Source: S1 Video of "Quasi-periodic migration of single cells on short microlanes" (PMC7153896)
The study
The authors print short fibronectin-coated stripes (microlanes), surrounded by a cell-repellent PEG-coated surface, and film single MDA-MB-231 human breast cancer cells on them. They track the nuclei, vary stripe length and tip shape, and compare the cell movement with a computer model.

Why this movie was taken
It is the example cell for the basic description of migration on a microlane 120 µm long and 20 µm wide. The cell is untreated apart from the nuclear stain. Single panel: phase contrast in grey, with the nucleus stained with Hoechst 33342 shown in blue; actin is not labelled. The thin black outline is not explained in the paper but presumably marks the microlane border. One image every 10 min; the printed clock (h:min) runs from 00:00 to 30:20. Scale bar 20 µm.

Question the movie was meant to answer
How do the position and shape of a single cell on a short microlane change over time, in the middle of the lane and at its ends?

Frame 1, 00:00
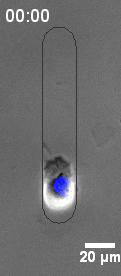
A single MDA-MB-231 cell, an invasive, mesenchymal-type breast cancer line, sits on a fibronectin stripe that it can grip through integrins. The surrounding PEG offers almost no adhesion, so the cell can travel only along one axis. In cells of this kind, actin polymerisation pushes out a thin lamellipodium, new adhesions anchor it, and actomyosin contraction pulls the nucleus and rear after it. A dominant front usually sustains itself by suppressing rival protrusions. The lane's ends test that polarity: a front that runs out of fibronectin must stall, and the cell must either rest or build a new front on its opposite side. Hoechst reports only nuclear position; protrusion has to be read from the phase-contrast outline.

At the start, the cell occupies roughly the last third of the lane near one end and already looks asymmetric. A thin, dark, ruffled sheet faces the open lane, while the body around the nucleus is thick and rounded, giving the bright phase halo, and stops just short of the tip. This suggests a front directed away from the end, with a weakly spread rear, though one frame cannot establish movement. The fine strand ahead of the sheet may be a filopodium or a retraction fibre left from an earlier position.

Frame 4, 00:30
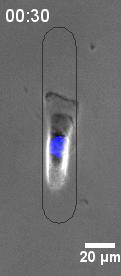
The cell is now migrating away from the lane end, which confirms the polarity suggested at the start. Its lamellipodium advances steadily, about 40 µm in 30 min, as a thin sheet spanning nearly the whole fibronectin width with a dark ruffled rim. That rim probably marks actin-driven ruffling.

The nucleus follows by about 25 µm and the rear by only about 15 µm, so the cell lengthens from roughly 35 to 60 µm. The rear does not simply lag. It first moves up with the rounded body, then a thin, flat sheet extends several micrometres back toward the lane end at 00:20 and partly withdraws by 00:30. This may be a short-lived rear protrusion losing to the dominant front, or the body flattening onto the fibronectin.

The thick body becomes a narrow column with its bright halo along the flanks, and the nucleus elongates along the lane, consistent with tension between front and rear adhesions and lateral squeezing by the cell cortex.

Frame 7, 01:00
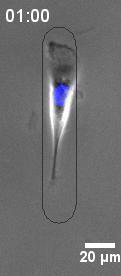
The cell is crossing the lane with a stable front-rear polarity, but its rear has stopped following, so it is being stretched over its own trailing adhesions. The lamellipodium and nucleus advance together at about 1 µm/min, each covering just over 30 µm, and the distance between them hardly changes. The front's actin-driven protrusion and the forces moving the nucleus are therefore well matched.

The rear tip shifts by only a few micrometres. At 00:40 it ends in a small, flared foot, probably an adhesive anchor; the foot then shrinks while the rear body is drawn into a thin tail. The cell lengthens from about 60 to nearly 90 µm. Integrin adhesions at the tail tip probably resist contraction, loading the tail with tension, although membrane and cytoplasm have mostly moved forward.

The nucleus becomes wedge-shaped, broad in front and narrower behind, matching the tapered cell body. The front is now about 10 µm from the far tip and has not visibly slowed.

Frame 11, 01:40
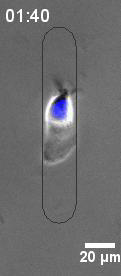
The cell has reversed polarity near the lane tip and is migrating back without turning its body. The stretched tail gives way first: by 01:10 its end has recoiled about 50 µm, probably as its adhesions failed under contractile tension, and the nucleus rounds up as the stretch is released. The old front gains only about 5 µm more, as expected when a lamellipodium is running out of fibronectin.

By 01:20 the old front has collapsed to dark strands, while a new thin sheet reaches nearly 25 µm beyond the rounded cell body, on the side of the former rear. Ten-minute sampling cannot show which came first. The nucleus barely moves during this switch, so protrusion repolarises before the nucleus follows. In other cells, tail release can trigger protrusion by freeing membrane and tension; here, loss of the dominant front could equally have lifted its suppression of the rear.

The new lamellipodium then widens across the lane and advances at about 1 µm/min, with the nucleus close behind at a similar speed.

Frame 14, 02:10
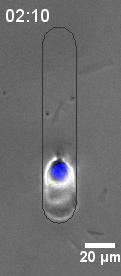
The cell carries its reversed polarity back to the end where it began, this time as a compact unit. The lamellipodium advances about 35 µm and by 02:10 fills the rounded tip, its oblique edge becoming an arc that matches the fibronectin border. Adhesion probably sets that shape, since the surrounding PEG gives new protrusion little to hold. The front's gain falls from roughly 14 to 9 µm per 10 min, but it has not collapsed.

Unlike in the first crossing, the rear keeps pace with the nucleus, leaving only short strands that shrink. Between 01:50 and 02:00 nucleus and rear move about 17–18 µm, outpacing the front, and the cell shortens from about 45 to under 40 µm. Rear adhesions are therefore probably releasing readily under actomyosin contraction, so a long tail is not inherent to this cell's migration. The nucleus changes from wedge-shaped to nearly round by 01:50, consistent with lower tension along the lane.

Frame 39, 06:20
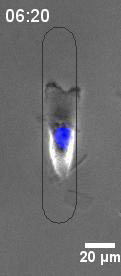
The cell is still shuttling, and its turns need neither a tail recoil nor a lane end. A second crossing, compact at about 50-60 µm, brings the front within 3 µm of the far tip at 03:30. The former rear is already extending there while the front is still spread. By 03:40 the front has shrunk to a dark knot, and a narrow protrusion with a flared tip reaches about 30 µm from the old rear beside a shorter one; by 04:10 they have become one broad sheet. No long tail recoils just before this turn, unlike at 01:10. Back at the starting end the nucleus catches up with the stalled front, shortening the cell to about 40 µm by 04:40; by 05:00 it has reversed.

The next excursion fails with nearly 40 µm of lane still ahead. By 05:20 the cell is stretched to about 70 µm over a forked tail; within 10 min the front collapses some 30 µm and a new sheet extends just beyond the old tail. Running out of fibronectin, invoked at 01:40, is therefore not required. Here the anchored tail apparently held while the front lost grip, perhaps a tug-of-war decided by tension or front instability.

That sheet fills the starting tip at 05:40, shrinks by 05:50 as small protrusions appear opposite it, and polarity flips again. By 06:20 a notched lamellipodium is advancing at about 1.5 µm/min, restretching the cell to about 60 µm.

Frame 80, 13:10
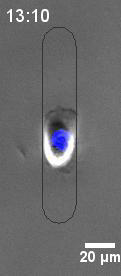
The cell is still shuttling by the same polarity switch after nearly seven more hours, with its single nucleus and similar front speeds (1.3-1.7 µm/min). One far-end reversal fails first. At 09:10 the front shrinks over a thin tail whose tip flares into a foot and creeps backward about 10 µm, yet by 09:30 the same end has rebuilt a lamellipodium that reaches the tip. The tail recoils about 40 µm by 09:40, and only at 09:50 does a sheet leave the former rear. Front loss alone is therefore not sufficient for reversal; perhaps the end kept residual polarity, or the narrow foot could not compete.

Other turns help with the order left open at 01:40. By 06:50 and 11:40 the tail has recoiled about 30 µm while the front is still spread; ten minutes later the front is a dark knot, and the opposing sheet is clear only after ten more. Tail release then front loss thus precede the new front there.

At the starting end the cell passes through a rounded state. The old sheet withdraws and the cell shrinks to about 26 µm by 10:50; at 11:00 both ends spread at once before the outbound one wins. The same happens at 12:40-13:00. The rounding is probably low spreading between fronts rather than mitosis, since the cell repolarises undivided. By 13:10 it migrates away again, only about 35 µm long.

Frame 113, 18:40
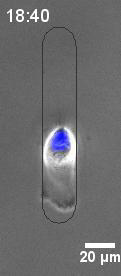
The cell still shuttles with a single nucleus, and its machinery shows no clear slowing: fronts advance at about 1.3-1.7 µm/min, and a round trip still takes roughly two hours. This argues for self-renewing polarity rather than a fading response.

The state in which a run begins does not fix the cell's shape. The compact cell of 13:10 flattens or extends a rear about 20 µm backward within 10 min, then stretches over that tail to about 90 µm by 13:40, as long as in the first crossing. Tail grip, probably through integrins, can therefore be rebuilt during a run. After rounding to about 25 µm at 14:40, the cell instead crosses at only 55-60 µm.

At the starting end both sides again spread together. The old sheet has nearly withdrawn at 16:40 but re-spreads into the tip by 16:50; a small protrusion appears opposite it at 17:00, and at 17:20 both persist. The tip then lets go by about 20 µm, and the rear holds there as a tapered tail, so the cell is about 80 µm long by 17:50.

By 18:00 that tail has recoiled nearly 40 µm while the front still advances to about 5 µm from the far tip. Only at 18:10 has the front collapsed to strands, with a broad opposing sheet by 18:20. Tail release again precedes front loss. The cell returns shorter, about 50 µm at 18:40.

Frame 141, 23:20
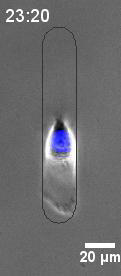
The cell still shuttles as one polarised, mononucleate unit, but not as a strict clock. At the starting end it first pauses: from 19:10 to 19:50 the nucleus stays within about 4 µm while the old sheet remains in the tip and no front grows opposite until 19:40. Once polarised, it runs at full speed (fronts 1.3-2 µm/min), so the pause reflects a wait for polarity rather than weaker protrusion. It stretches to nearly 90 µm by 20:30; by 20:50 the tail has recoiled about 40 µm, the front has shrunk, and a small rounded protrusion already leaves the former rear.

The next trip separates tail release from reversal. At the starting end, a small protrusion appears opposite the old sheet by 21:40 while that sheet still fills the tip. Both ends persist at 22:00, stretching the cell to about 70 µm. The rear then retracts in steps, about 36 µm by 22:20, yet the front gains about 17 µm more by 22:30 as the rear rounds up without protruding. Only by 22:50, after the front came within about 5 µm of the far tip, has it narrowed to strands opposite a new sheet. Tail release is therefore probably not a sufficient trigger.

At 23:20 the cell is again about 60 µm long, mostly because its lamellipodium has outrun the nucleus, so tail anchorage is not the only cause of elongation.

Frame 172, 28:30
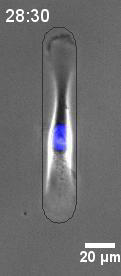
The cell now holds both ends of the lane at once, about 112 µm long and the longest seen so far, so its shuttling has become a near-balanced tug-of-war, for the second time in this interval. It is still mononucleate. First a departure from the starting end aborts: protrusions at 23:40-24:00 withdraw, the cell rounds by 24:10, and a lasting front appears only at 24:20.

At the far end, the front stays spread in the tip for about an hour from 25:10 while a sheet grows from the former rear at about 0.7 µm/min. The nucleus hardly moves, and the cell reaches about 105 µm by 26:30. The old front narrows to a tail, which by 26:50 has recoiled about 65 µm, probably as its adhesions failed under tension; the nucleus jumps about 25 µm and rounds.

At the starting end the roles are mirrored. By 27:10 two small protrusions stand on the former rear, and one takes over, consistent with local competition between fronts. The old sheet stays in the tip for over an hour without a clear ruffled rim, so it may be a passive integrin anchor. Suppression between the two ends looks incomplete. The nucleus narrows to twice as long as wide and creeps at only 0.2-0.3 µm/min, while the new front again advances at about 0.7 µm/min. Between the two episodes' holds the outbound run at 24:30-25:10 was fast, so the slowing more likely reflects tension or limited membrane than lasting decline.

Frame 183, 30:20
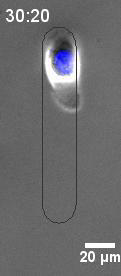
The tug-of-war ends with the far-end front losing its grip, yet the cell keeps its direction. By 28:50 that lamellipodium has collapsed to a thin strand, and by 29:00 the strand has recoiled about 40 µm more while the nucleus is drawn back about 16 µm, probably because front adhesions failed under tension. Small protrusions already stand on the same side, and by 29:10 one has become a ruffled fan. The sheet at the starting end builds no front and withdraws, supporting its role as a passive anchor. As at 09:10-09:30, front loss is not sufficient for reversal.

Once unanchored, the cell advances at about 1.5 µm/min to 29:40, so the slow run at 28:30 probably reflected tension or limited membrane, not decline.

By 29:50 the compact cell, about 45 µm long, fills the far tip. At 30:10 the nucleus is nearly round and at its farthest point, and a thin sheet has begun to leave the former rear. By 30:20 it reaches about 15 µm out, the old front has dwindled, and the nucleus has started back: another polarity reversal is under way, with the cell still mononucleate after 30 hours.

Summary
A single MDA-MB-231 cell shuttles along the fibronectin lane for 30 h by repeatedly rebuilding its front-rear polarity on the opposite side, without turning its body. A lamellipodium, presumably actin-driven and integrin-anchored, leads. The nucleus follows and the rear releases, probably by actomyosin contraction. In a LifeAct-labelled cell from the same study, actin lines the advancing rim. The first crossing (00:00-01:00) stretches the cell to nearly 90 µm; its tail then recoils and a new front carries it back (01:10-02:10). One excursion fails in mid-lane (05:20). The nucleus enters the far half twelve times, some visits two hours apart and the longest gap nearly five, because the cell sometimes pauses (19:10-19:50) or holds both ends (25:10-26:40, 27:10-28:50). Runs between these holds stay fast, so polarity renews itself, but not as a strict clock. At the far end the tail often recoils first, then the front collapses, then a new sheet grows, but the order varies. The nucleus never divides; its Hoechst area grows by roughly half over the movie, probably interphase growth, though flattening could contribute.

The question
In mid-lane the cell is polarised and usually elongated: a broad lamellipodium leads and a tapered body and tail follow, with the front advancing at about 1-1.7 µm/min (00:30-01:00, 06:20, 23:20). Peak lengths on outbound crossings range from under 60 to about 90 µm. At an end, the front spreads into the tip and stalls or collapses, the nucleus turns some 20-35 µm from the tip, and the cell often shortens and rounds. A new sheet then grows from the former rear before the nucleus reverses (01:20-01:40, 12:40-13:10, 30:20). Sometimes the old sheet persists and the cell stretches instead (17:20-17:50), at the extreme across the whole lane (28:30). The movie answers clearly for this cell. It answers only partly in general: it shows one cell and one lane length, and the molecular trigger is not visible. In the study's example on a 70 µm lane, sampled frames mostly show a cell extended toward both tips while its nucleus shifts between them, so lane length probably matters.

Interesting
1. *Turns at the starting end change character.* At the first turns the old sheet was gone, or nearly so, when the new front grew (02:30, 04:50, 05:50, 08:00). From 11:00 on, every lasting departure begins with both ends spread (11:00, 13:00, 15:00, 17:00, 19:50, 21:40, 24:20, 27:10). Cell growth, stronger adhesion or secreted matrix left at that end could explain this. Moderate confidence in the pattern, low in the cause. Test: image paxillin and cell volume over many cells.

2. *Two fronts can coexist for an hour or more.* Suppression between ends must then be weak. In MDA-MB-231 cells on collagen, blocking ROCK produced two or three active-Rac1 poles where untreated cells had one, and impaired tail retraction [PMC7380942]. A drop in contractility could therefore underlie the holds at 25:10 and 28:30; strong tip adhesion is the alternative. Low confidence. Test: a RhoA or myosin reporter, and graded ROCK inhibition on lanes.

3. *Polarity can outlast its lamellipodium.* The far-end front shrank at 09:10 but was rebuilt at the same end by 09:30; after the collapse at 28:50 a new fan stood on the same side by 29:10. A lasting internal asymmetry, such as Rac activity or myosin distribution, might restore direction, or the opposite end may simply have been unable to build a winning front. Good confidence in the events, low in the cause. Test: Rac biosensor or myosin imaging, with local photoinhibition of the front.

